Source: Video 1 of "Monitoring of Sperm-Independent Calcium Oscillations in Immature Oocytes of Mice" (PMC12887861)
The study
The authors describe how to collect immature oocytes from the ovaries of juvenile (12, 15 and 21 days old) and adult C57BL/6J mice, load them with a calcium dye and record them by live confocal imaging. No sperm are involved.

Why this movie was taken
It is the example recording for the protocol. The oocytes come from females 12 days after birth; about 200 were collected from the ovaries of three mice. They were loaded with Oregon Green 488 BAPTA-1 AM (2 µM, 15 min), whose fluorescence gets brighter when calcium rises, then washed and kept in a stage-top incubator with 5% CO2. Single panel, greyscale: the round objects are oocytes, about 50 µm across. 10× objective; the protocol gives one image every 10 s. The printed clock (h:mm:ss) runs from 0 to about 2 h. Scale bar 40 µm. Whether frames are single sections or projections is not stated.

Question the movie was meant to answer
How does the calcium signal in each immature oocyte behave over time without sperm, and is it alike in all oocytes?

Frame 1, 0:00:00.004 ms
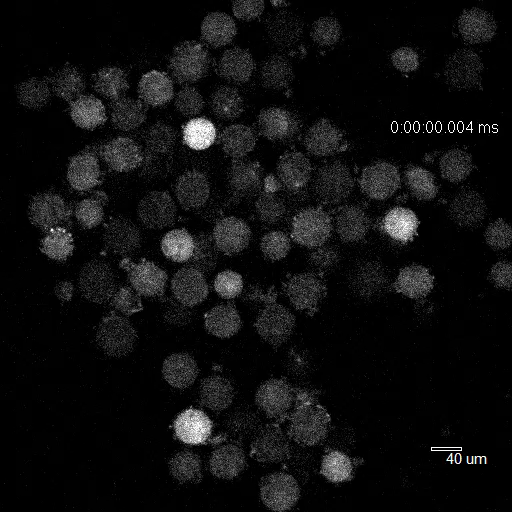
These are growing oocytes from 12-day-old mice, separated from their follicles and, at this age, expected to be arrested in meiotic prophase I. From other work, such oocytes store calcium in the endoplasmic reticulum. IP3 receptors release it into the cytosol, SERCA pumps return it, plasma-membrane pumps expel some, and entry through membrane channels such as CaV3.2 and TRPM7 refills the store. When release feeds back on itself and then shuts off, calcium can rise in repeated spikes. At fertilisation sperm PLCζ drives this cycle through IP3, but adult prophase oocytes are known to oscillate spontaneously. Without sperm, the recording asks whether these younger cells do so too, and whether they all behave alike.

At the start the oocytes already differ: most glow dimly and evenly, a handful are several times brighter across the whole cell, and others lie between. The bright ones have dim neighbours, so the population shows no common high-calcium state. The brightest cells may be caught in a calcium rise or may hold calcium high persistently. However, Oregon Green BAPTA-1 is not ratiometric, so dye loading and focal depth also affect brightness; only changes within each cell can separate these. Small bright bumps on some surfaces are probably adhering granulosa cells or fragments.

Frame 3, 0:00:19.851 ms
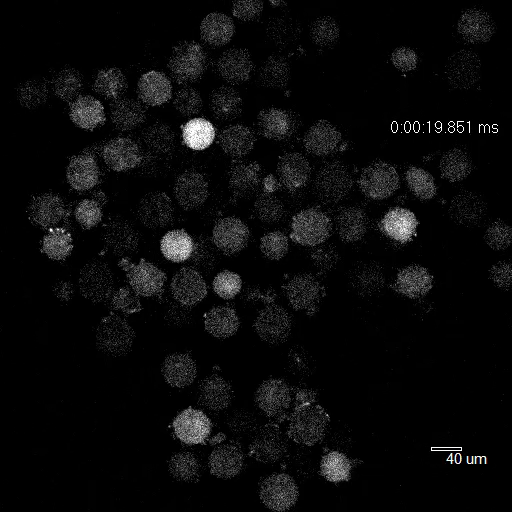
Two bright oocytes are probably changing their calcium independently, and in opposite directions. Near the lower end of the group, one of the brightest cells has faded clearly across its whole width, while a bright oocyte near the middle has become somewhat brighter. Most dim cells have darkened together, and the empty medium darkens with them, which points to a shift in detection rather than to bleaching or a shared calcium fall. The lower cell fades several times more than any other and the middle one rises against that trend, so a field-wide effect explains neither.

The fading cell may be in the falling phase of a calcium rise, with SERCA and plasma-membrane pumps clearing calcium faster than it enters the cytosol; in the other, release or entry may be outpacing removal. The brightest oocyte of all stays high, so its state outlasts 20 s. Two time points cannot yet show repeated spikes.

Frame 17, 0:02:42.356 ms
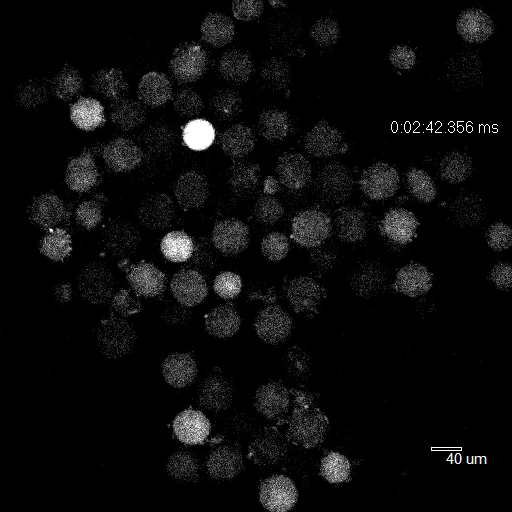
Individual oocytes are now spiking on their own schedules, without sperm. Left of centre, one bright oocyte dims by 0:41, jumps near 2:00, dips by 2:22 and is rising again at 2:42: the first sign of repetition within a cell. The small oocyte to its lower right flashes across its whole width near 1:20 and is nearly back down by 2:00, while its neighbours stay dim. Others rise later: one at the upper right near 2:00, then the lowest oocyte and one at the upper left. This staggering argues against a single shared stimulus or focus drift. Release from the endoplasmic reticulum that shuts off, followed by pump clearance, would probably give such brief pulses, although pulsed entry could contribute.

The brightest oocyte instead reaches display saturation by 1:01 and is still there at 2:42, so release or entry outlasts removal for more than a minute and a half in this cell. About a third of the 58 oocytes that can be followed have already risen clearly; the rest show no clear spike yet, so behaviour is mixed.

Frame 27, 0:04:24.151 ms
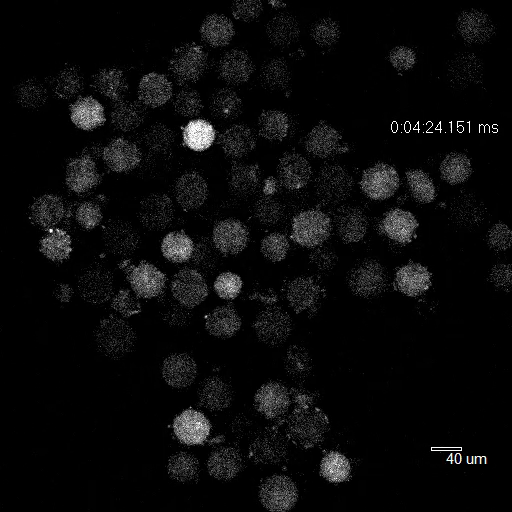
The small oocyte below and to the right of the bright left-of-centre cell spikes again, about two minutes after its first flash, so this cell now repeats. Its whole width brightens between about 3:02 and 3:23 and is nearly back to its earlier level by 4:03, while the cells touching it show no matching jump. A rise this quick probably needs self-reinforcing release through IP3 receptors, with SERCA and plasma-membrane pumps then clearing the calcium. The pause would let the store refill and the receptors recover.

Other oocytes follow slower courses. The lowest cell and the left-of-centre cell fade over more than a minute, and the upper-left one stays high to about 4:03 before it starts to fall. On the right side of the group, the round oocyte beside the oval one rises from 3:02, peaks near 3:43 and is fading by 4:24, when two others nearby are only just rising, so timing remains staggered.

The brightest oocyte leaves saturation after 3:23 and returns to about its starting brightness by 4:24. It has probably had a burst of release, more than two minutes long, on a raised floor that continuing entry, leak or heavy dye loading could hold up.

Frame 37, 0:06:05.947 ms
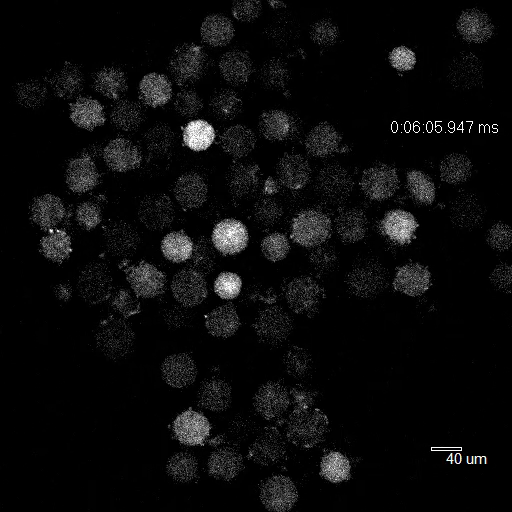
The small repeating oocyte fires a third time without sperm, so its calcium behaves as a genuine oscillation, though not a strict clock: this peak comes nearly two and a half minutes after the last. It brightens slightly by 5:25, reaches display saturation at 5:45 and is falling by 6:05. That slow lead-in followed by a jump is what regenerative release would give, with calcium creeping up until IP3 receptors open together; slow store refilling could set the wait.

The larger oocyte just above it flares across its whole width only at 6:05, as does a small isolated oocyte at the upper right. The short delay between neighbours is probably coincidence, since the first cell's earlier spikes drew no such flare from this cell, and the isolated cell has no contact to receive a signal.

On the right side of the group, recovery speeds differ: the round oocyte beside the oval one loses most of its rise within about 20 s, by 4:45, while one below it fades over more than a minute. The bumpy-edged oocyte there is rising again by 6:05. The brightest oocyte holds a steady level just below saturation, a raised floor rather than a pulse.

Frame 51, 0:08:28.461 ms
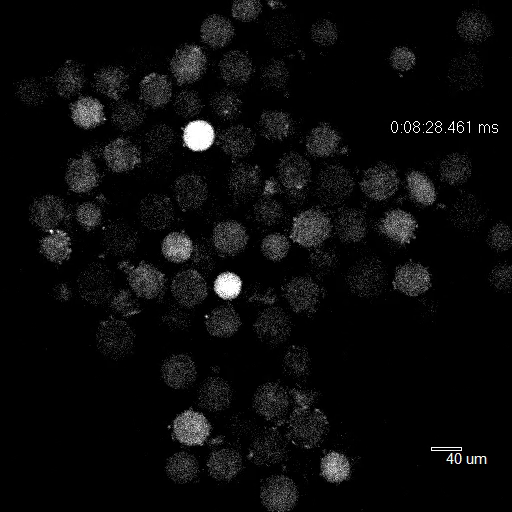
The small repeating oocyte fires a fourth time, so its oscillation is sustained. It settles for more than a minute and a half after its 5:45 peak, starts up by 8:08 and reaches display saturation at 8:28. The wait has stretched from about two minutes to about two minutes forty; slower store refilling or receptor recovery could explain this, though few cycles are available.

Its neighbours have different kinetics. The left-of-centre cell saturates at 6:26, nearly four minutes after its last high, and has recovered by 6:46, as quickly as the isolated upper-right oocyte recovers by 6:26. The larger oocyte between these neighbours instead holds a slowly sagging plateau for about 80 s, then drops within about 20 s near 7:47. Release that continues through the plateau and then shuts off would give that shape, with pumps clearing the rest; the bumpy-edged oocyte on the right makes a similar long rise over the same minutes.

The brightest oocyte jumps back into full saturation by 8:28, probably a second burst on its raised floor. The oval oocyte beside the bumpy-edged one brightens steadily, without spikes, which looks more like continuing entry or leak than cycles of release. Many other cells still show no clear spike.

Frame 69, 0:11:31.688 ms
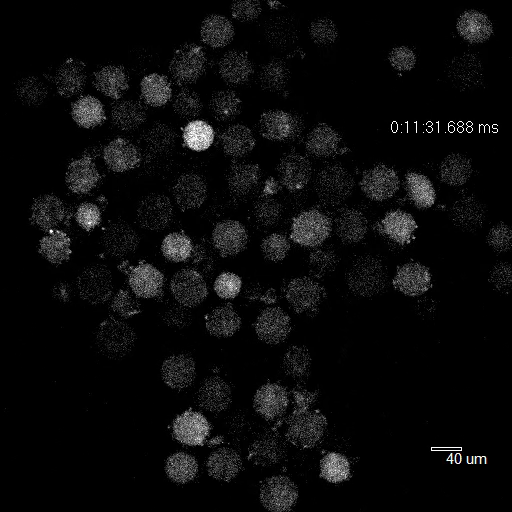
Individual oocytes keep releasing calcium on separate schedules, and some previously quiet ones now join in: about a third of those that can be followed rise within these three minutes. The left-of-centre cell makes a double rise, up at 9:29, lower by 9:50, higher at 10:10 and largely down by 10:50, about three minutes forty after its last high. A second release before the first has been fully cleared would give such a pair.

Its small repeating neighbour loses its fourth spike within about 20 s and then stays flat, with no fifth peak three minutes on; its wait is lengthening, as if the store refills more slowly or the receptors are less excitable.

An upper-left oocyte rises at 10:30, a large one at the far upper right at 10:50, and a small one at the left edge by 11:31. By then the first has lost a little of its rise and the second about half, suggesting different rates of removal or continued entry.

The brightest oocyte ends its second burst, falling from saturation within about a minute of 9:29 to slightly below its earlier floor. The oval oocyte keeps brightening and is now about twice as bright as at the start, so its entry or leak probably exceeds removal.

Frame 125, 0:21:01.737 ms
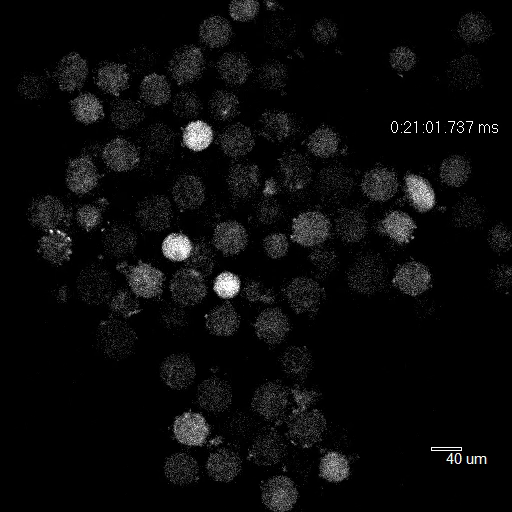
Spontaneous calcium release continues without sperm, and repetition is no longer limited to the first few oocytes: more than half of those that can be followed rise in these nine and a half minutes, and about three quarters have now risen at least once. The large far upper-right cell is high again at 14:55 and at about 18:40, repeating roughly every four minutes. A bumpy-edged oocyte on the right makes another long rise near 12:53 and has recovered by 14:15. The larger central oocyte, which flared at 6:05, rises by 16:57, stays raised for over a minute and is down by 18:40.

The small repeating cell fires a fifth time at 12:33, about four minutes after its fourth, then waits until 21:01 for a sixth. Its successive waits of about 2, 2.4, 2.7, 4 and 8.5 minutes lengthen steadily, as if its store refills more slowly or its receptors become harder to excite. Its left-of-centre neighbour is high from 20:41 to 21:01. Their earlier timing differed and the larger cell beside them stays low, so coincidence is more likely than signalling.

The brightest oocyte stays on its raised floor between bursts, while the oval one brightens steadily, consistent with entry or leak that removal does not match.

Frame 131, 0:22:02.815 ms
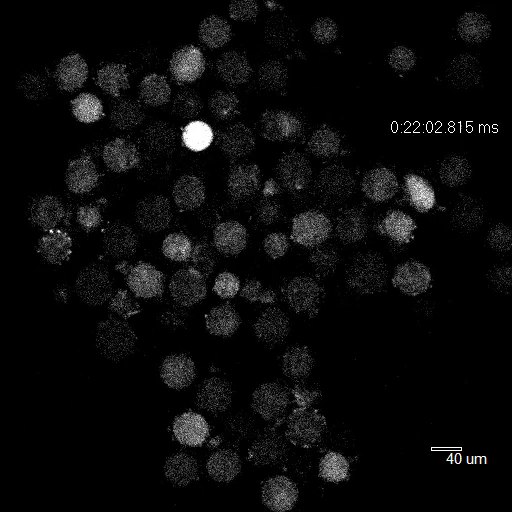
The left-of-centre oocyte and its small repeating neighbour end their spikes together. Both lose most of the rise within about 20 s, by 21:22, and then change little. So quick a fall probably means IP3-receptor release has shut off while SERCA and plasma-membrane pumps keep clearing calcium; the later plateau suggests that removal and background entry nearly balance. The larger oocyte beside them stays steady, so coincidence still fits, although this one shared spike cannot exclude coupling.

The brightest oocyte brightens slightly at 21:42, then is fully saturated across its width by 22:02, a third burst of release riding on its raised floor, though clipping hides its size. The larger oocyte just above it also jumps by 22:02, one at the upper left brightens, and several dim cells rise briefly in the same minute, about ten in all. They lie scattered among cells that do not respond and peak at different moments, so a single trigger is not evident. Such bunching could be chance, or a weak common influence such as a small change in the medium.

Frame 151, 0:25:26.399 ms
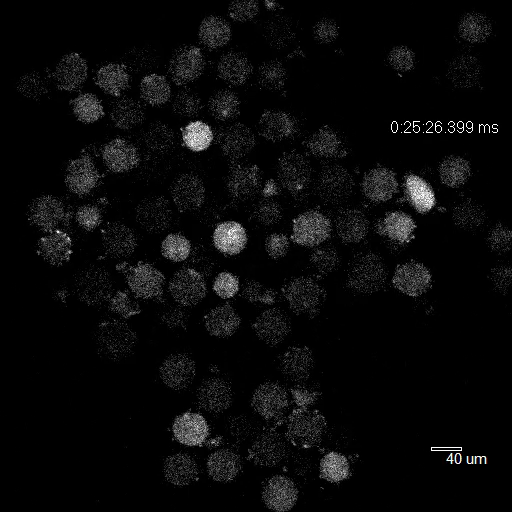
The brightest oocyte ends its burst but not its high-calcium state. It stays fully saturated to about 22:43, falls by 23:03, then holds a bright plateau through 25:26 that is somewhat lower than before the burst. This fits a transient release, probably through IP3 receptors, on persistently raised calcium. Once release shuts off, SERCA and plasma-membrane pumps clear the excess, while continuing entry or leak probably keeps the floor high.

The larger central oocyte fires again without sperm. It brightens slightly before jumping across its whole width between 25:06 and 25:26, about eight and a half minutes after its last rise began. The smaller cells beside it do not follow, weakening the case for direct coupling. The far upper-right oocyte is also high at 22:23 and 23:03 but low by 23:44, extending its repeats.

The oocyte above the brightest cell and the smaller upper-left one stay raised for about a minute and are back down by 23:44, so their release or entry probably lasts longer than in the briefest spikes. About ten oocytes rise in this interval while the others stay low, and the oval one continues its steady brightening.

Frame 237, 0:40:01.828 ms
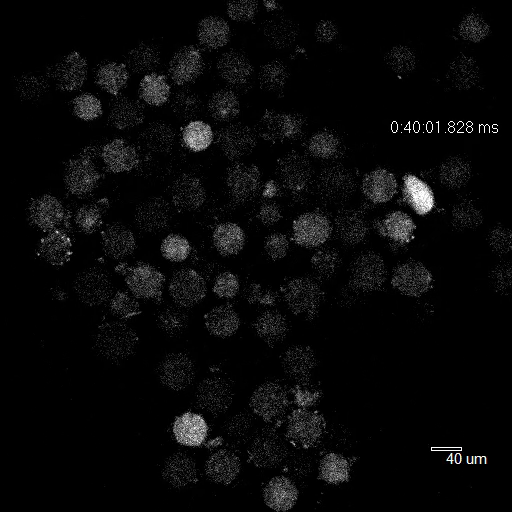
Spontaneous calcium release remains widespread without sperm: more than half of the oocytes that can be followed rise at least once in these fifteen minutes. At the upper left, the uppermost of three neighbours rises near 32:14 and again at 40:01, nearly eight minutes apart. The small oocyte to its left also rises near 32:14, is down by 33:35 and fires a separate brief spike at 35:16; the third spikes only at 35:16 and 39:00. IP3-receptor release followed by pump clearance probably drives each rise, with differing store refilling setting the wait.

The larger central oocyte loses its 25:26 spike by 27:08 and fires again at 33:15 for about a minute. One of a touching pair to the right of the brightest cell now repeats every three to four minutes, the most regular cycle here. The small repeating cell only fades, so its cycle appears to have stopped after its waits lengthened.

The round, persistently bright oocyte above centre bursts again near 36:18 and drops to a lower floor by 37:19. The oval cell keeps brightening until about 37:00, to nearly four times its starting signal, then holds near saturation. Bleaching or focus alone would not explain that divergence; in the oval cell, entry or leak probably outpaces removal, and its shape makes damage plausible.

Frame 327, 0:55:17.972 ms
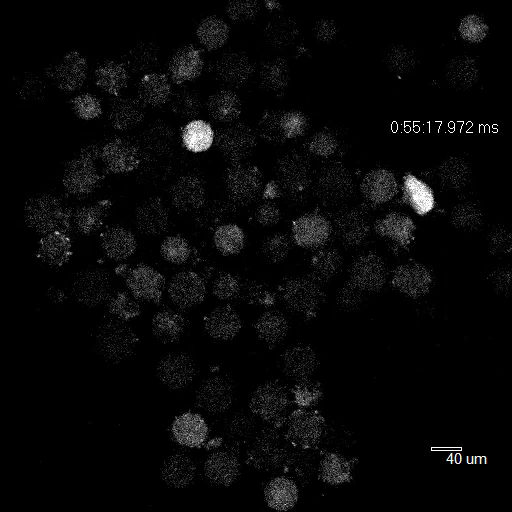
The round, persistently bright oocyte above the centre can still raise its calcium sharply without sperm after nearly an hour. It dims slowly to 52:55, then brightens strongly across its width by 55:17. The rebound shows that bleaching or dye loss has not removed its ability to report calcium; more likely, IP3-receptor release, renewed entry or both raised it again.

The small upper-left oocyte fires a brief spike at 42:44, recovers by 43:05 and rises again from about 43:46 to 45:18, so what might look like one slow rise is two events. Its uppermost neighbour loses its 40:01 rise by 41:03. A low-central cell makes a double rise at 52:55 and 53:56, and the far upper-right one rises by 55:17. One of the touching pair to the right of the round bright cell keeps cycling about every three minutes, with each rise fading before the next, so it refills and releases its store more reliably than its neighbours.

About two fifths of the oocytes that can be followed rise in this interval, fewer than before, mostly at different moments. The oval cell stays near saturation without visible recovery, which keeps damage plausible.

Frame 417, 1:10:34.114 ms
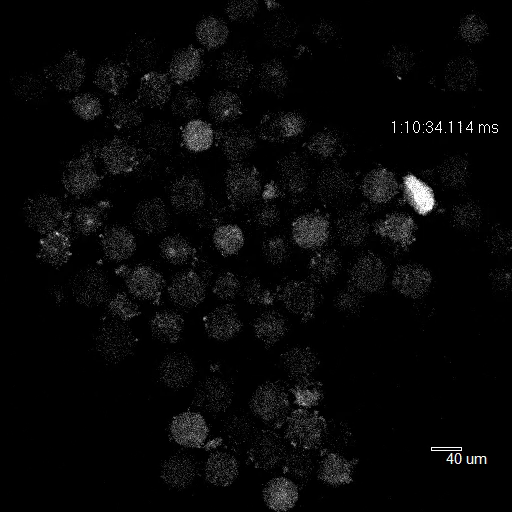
The round, persistently bright oocyte above the centre ends its rise but not its high-calcium state. It falls clearly by 56:39, then holds a raised plateau through 1:10:34. This makes a transient release, probably through IP3 receptors, more likely than a lasting return of entry. SERCA and plasma-membrane pumps would clear the excess, while continuing entry or leak could maintain the floor, though strong dye loading could contribute.

Other oocytes still rise separately without sperm. A cell just above the round one is high at 57:40, down by 1:00:23 and rises twice more after 1:06. The bumpy-edged oocyte beside the oval cell rises near 1:02:46 and recovers within a minute. The larger central oocyte, which flared at 6:05, more than doubles its signal at 1:04:27 and is down by 1:06, so its store still refills after half an hour of quiet. One of the touching pair beside the round cell makes its last clear rise at 1:05 and then holds a steady level. The slight common brightening after 1:04 is shared by debris and is not a calcium change.

The oval cell remains near saturation without recovery, so failed calcium control through damage stays plausible. Only about a fifth of the oocytes rise in this interval: spontaneous release is becoming rarer.

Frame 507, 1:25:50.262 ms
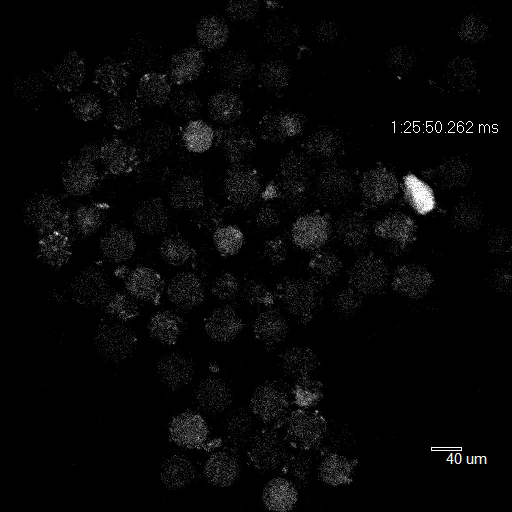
Spontaneous calcium release is now sparse but has not stopped after more than 80 minutes without sperm. The larger central oocyte rises weakly for about two minutes near 1:14, then fires a sharp spike across its whole width at 1:23:27 that is back down about 20 s later. A transient this short, with unchanged neighbours, fits IP3-receptor release within that cell, followed by clearance through SERCA and plasma-membrane pumps. Its store must therefore still hold releasable calcium.

The round oocyte beside the oval cell brightens briefly at 1:15:39 and recovers within about 20 s. The large oocyte to the right of the central one rises at 1:18:42, stays raised for about 40 s and recovers by 1:19:43, so brief and longer rises both persist. Only these and one weak rise on the right are evident in fifteen minutes.

The round cell above the centre keeps its raised level while fading slowly, as the small upper-left oocyte does, which is probably bleaching or dye loss. The oval cell stays near saturation, consistent with lasting failure of calcium control. Most other oocytes show no clear rise and appear quiescent.

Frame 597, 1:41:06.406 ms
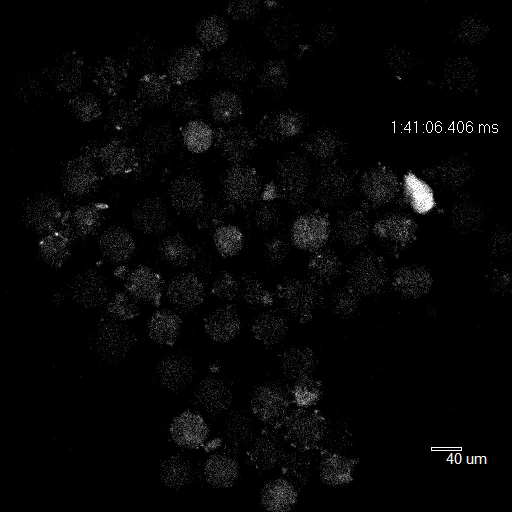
Two more oocytes raise their calcium before the group falls silent. The large oocyte to the right of the central one brightens at 1:31:16 and is down within about 40 s, as the central oocyte itself begins to rise; that cell peaks at 1:31:57 and stays raised for about a minute, some eight and a half minutes after its 1:23:27 spike. The earlier spikes of these two cells did not match in time, so this succession is probably coincidence. Both cells can therefore still refill and release a store after an hour and a half without sperm, probably through IP3 receptors.

No other oocyte rises, and none does after about 1:33. Many cells dim together and gradually, which is more likely bleaching or dye loss than a common fall in calcium. Poorer store refilling, less calcium entry or less excitable IP3 receptors could each end the spiking, perhaps after long culture and illumination.

The round cell above the centre stays brighter than its neighbours, and the oval cell stays near saturation. Because the oval cell still holds its dye, its membrane has probably not ruptured outright; failed pumping or persistent entry remains the likelier fault, although clipping would hide any fluctuation.

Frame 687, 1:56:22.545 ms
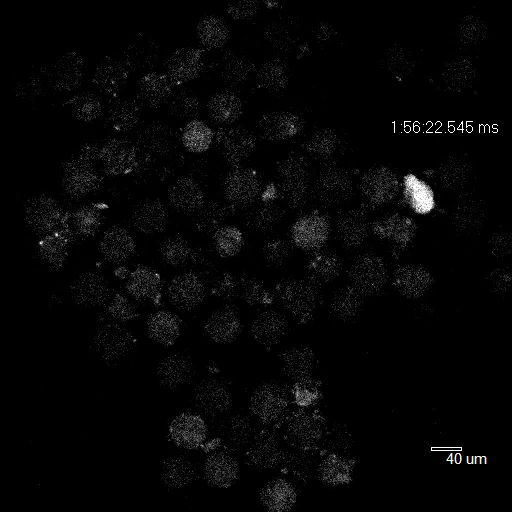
The oocytes remain quiet: none shows a clear calcium rise over these fifteen minutes, so spontaneous release has not resumed since about 1:33. Brief spikes are unlikely to be hidden, since rises lasting only 20 to 30 s stood out clearly earlier in the recording. Release has therefore become very rare or has stopped, through poorer store refilling, reduced entry or less excitable IP3 receptors; ageing in culture or light exposure could contribute. The dye signal of most cells has also fallen well below its starting level, so a weak rise in the dimmest cells could still escape notice.

The round cell above the centre stays brighter than its neighbours and the oval cell stays near saturation, so these differences between cells outlast the spiking. Without sperm, most oocytes have risen at least once and many repeatedly, some with brief spikes and others with plateaus of a minute or more, while a few held a high signal or stayed quiet. That mixture points to cell-specific calcium handling rather than one shared rhythm, although dye loading contributes to the steady brightness differences.

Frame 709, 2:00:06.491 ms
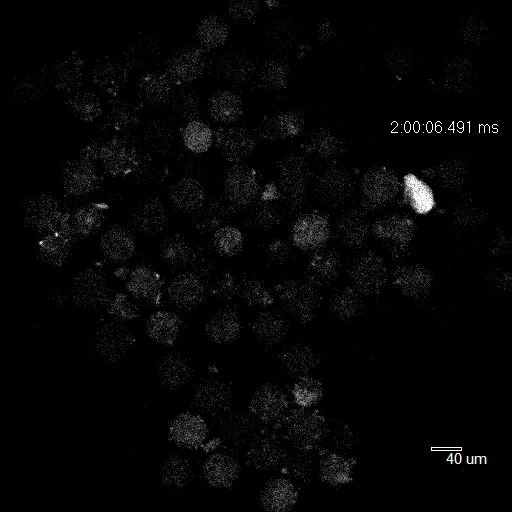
The oocytes stay quiet to the end of the recording, with no clear calcium rise in any cell over almost four minutes. In the first minutes of the recording a similar span held rises in more than twenty cells, so spontaneous release has very probably stopped or become rare across the group. The cells have lost more than half of their signal since the start, through bleaching, slow dye loss or lower resting calcium, but they keep some dye and most keep their round outline, so widespread membrane rupture is an unlikely cause. Poorer store refilling, reduced calcium entry or less excitable IP3 receptors remain possible, and this movie cannot separate them from effects of long culture or illumination.

The round cell above the centre is still brighter than its neighbours and the oval cell stays near saturation, consistent with a lasting, cell-specific failure to restore low calcium in the oval one.

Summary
These prophase-stage oocytes probably produce calcium spikes when IP3 receptors release stored calcium; SERCA and plasma-membrane pumps then clear it, and entry refills the store. In other work, mouse germinal-vesicle oocytes oscillate spontaneously and a TRPM7 blocker prevents this [PMC5041074]; here the molecules are inferred and the movie shows only the rises and falls. Of 58 round oocytes that can be followed, 52 rise by more than 40% at least once and 45 at least twice, with rises lasting from about 20 s to nearly two minutes. A small central cell spikes near 1:20, 3:23, 5:45, 8:28, 12:33 and 21:01, its waits lengthening, then stops. One of a touching pair repeats every three to four minutes from about 27:00 to 1:05. The larger central cell flares from 6:05 to 1:31:57. The brightest round cell bursts near 1:01, 8:28, 22:02, 36:18 and 55:17 on a raised floor. The oval cell brightens steadily, without spikes, to a maximum by about 37:00 and never recovers. Spiking declines from about six rises a minute in the first 20 minutes to almost none after 1:16, and the last begins near 1:31:36.

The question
The movie shows that most of these immature oocytes raise their calcium repeatedly without sperm, but not alike. Some give brief spikes (the small central cell, 1:20 to 21:01), others plateaus of a minute or more (the larger central cell, 6:05), one cycles regularly, the oval one only climbs, and a few show no clear rise. There is no shared rhythm, and neighbouring cells coincide no more often than distant ones, so direct coupling is unlikely. Rises do bunch slightly more than chance in the first hour, near 2, 10 and 21 minutes, so a weak common influence, such as recovery from handling, cannot be excluded. The non-ratiometric dye cannot give absolute calcium levels, and the movie cannot say whether the late silence is natural or comes from culture or illumination.

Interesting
1. Most oocytes fall silent without first slowing. The small central cell's waits lengthen, but among 39 cells with at least four rises, the later intervals are not longer overall (median 5.8 against 6.4 minutes). An abrupt loss of excitability or of entry may end spiking, rather than gradually poorer refilling. Confidence is moderate; adding fresh medium, raising external calcium or reducing illumination after the cells fall silent would test it.

2. The oval oocyte is already elongated at 0:19, before its signal rises; it climbs almost fourfold by about 37:00 and becomes longer and more tapered by 1:10:34 without clearly losing area. Deformation or membrane injury may precede calcium overload. The order is fairly clear, the cause is not; a viability dye, or removing external calcium, would test whether entry through a damaged membrane drives it.

3. The larger central oocyte narrows by roughly a fifth in diameter, mostly within the first 40 minutes, yet keeps spiking until 1:31:57. Some neighbours narrow too while others hardly change. It may be losing volume, perhaps through calcium-dependent ion and water efflux or early degeneration, but focus drift and fading could mimic this. Confidence is low; z-stacks with a membrane dye, with and without calcium chelation by BAPTA-AM, would decide.

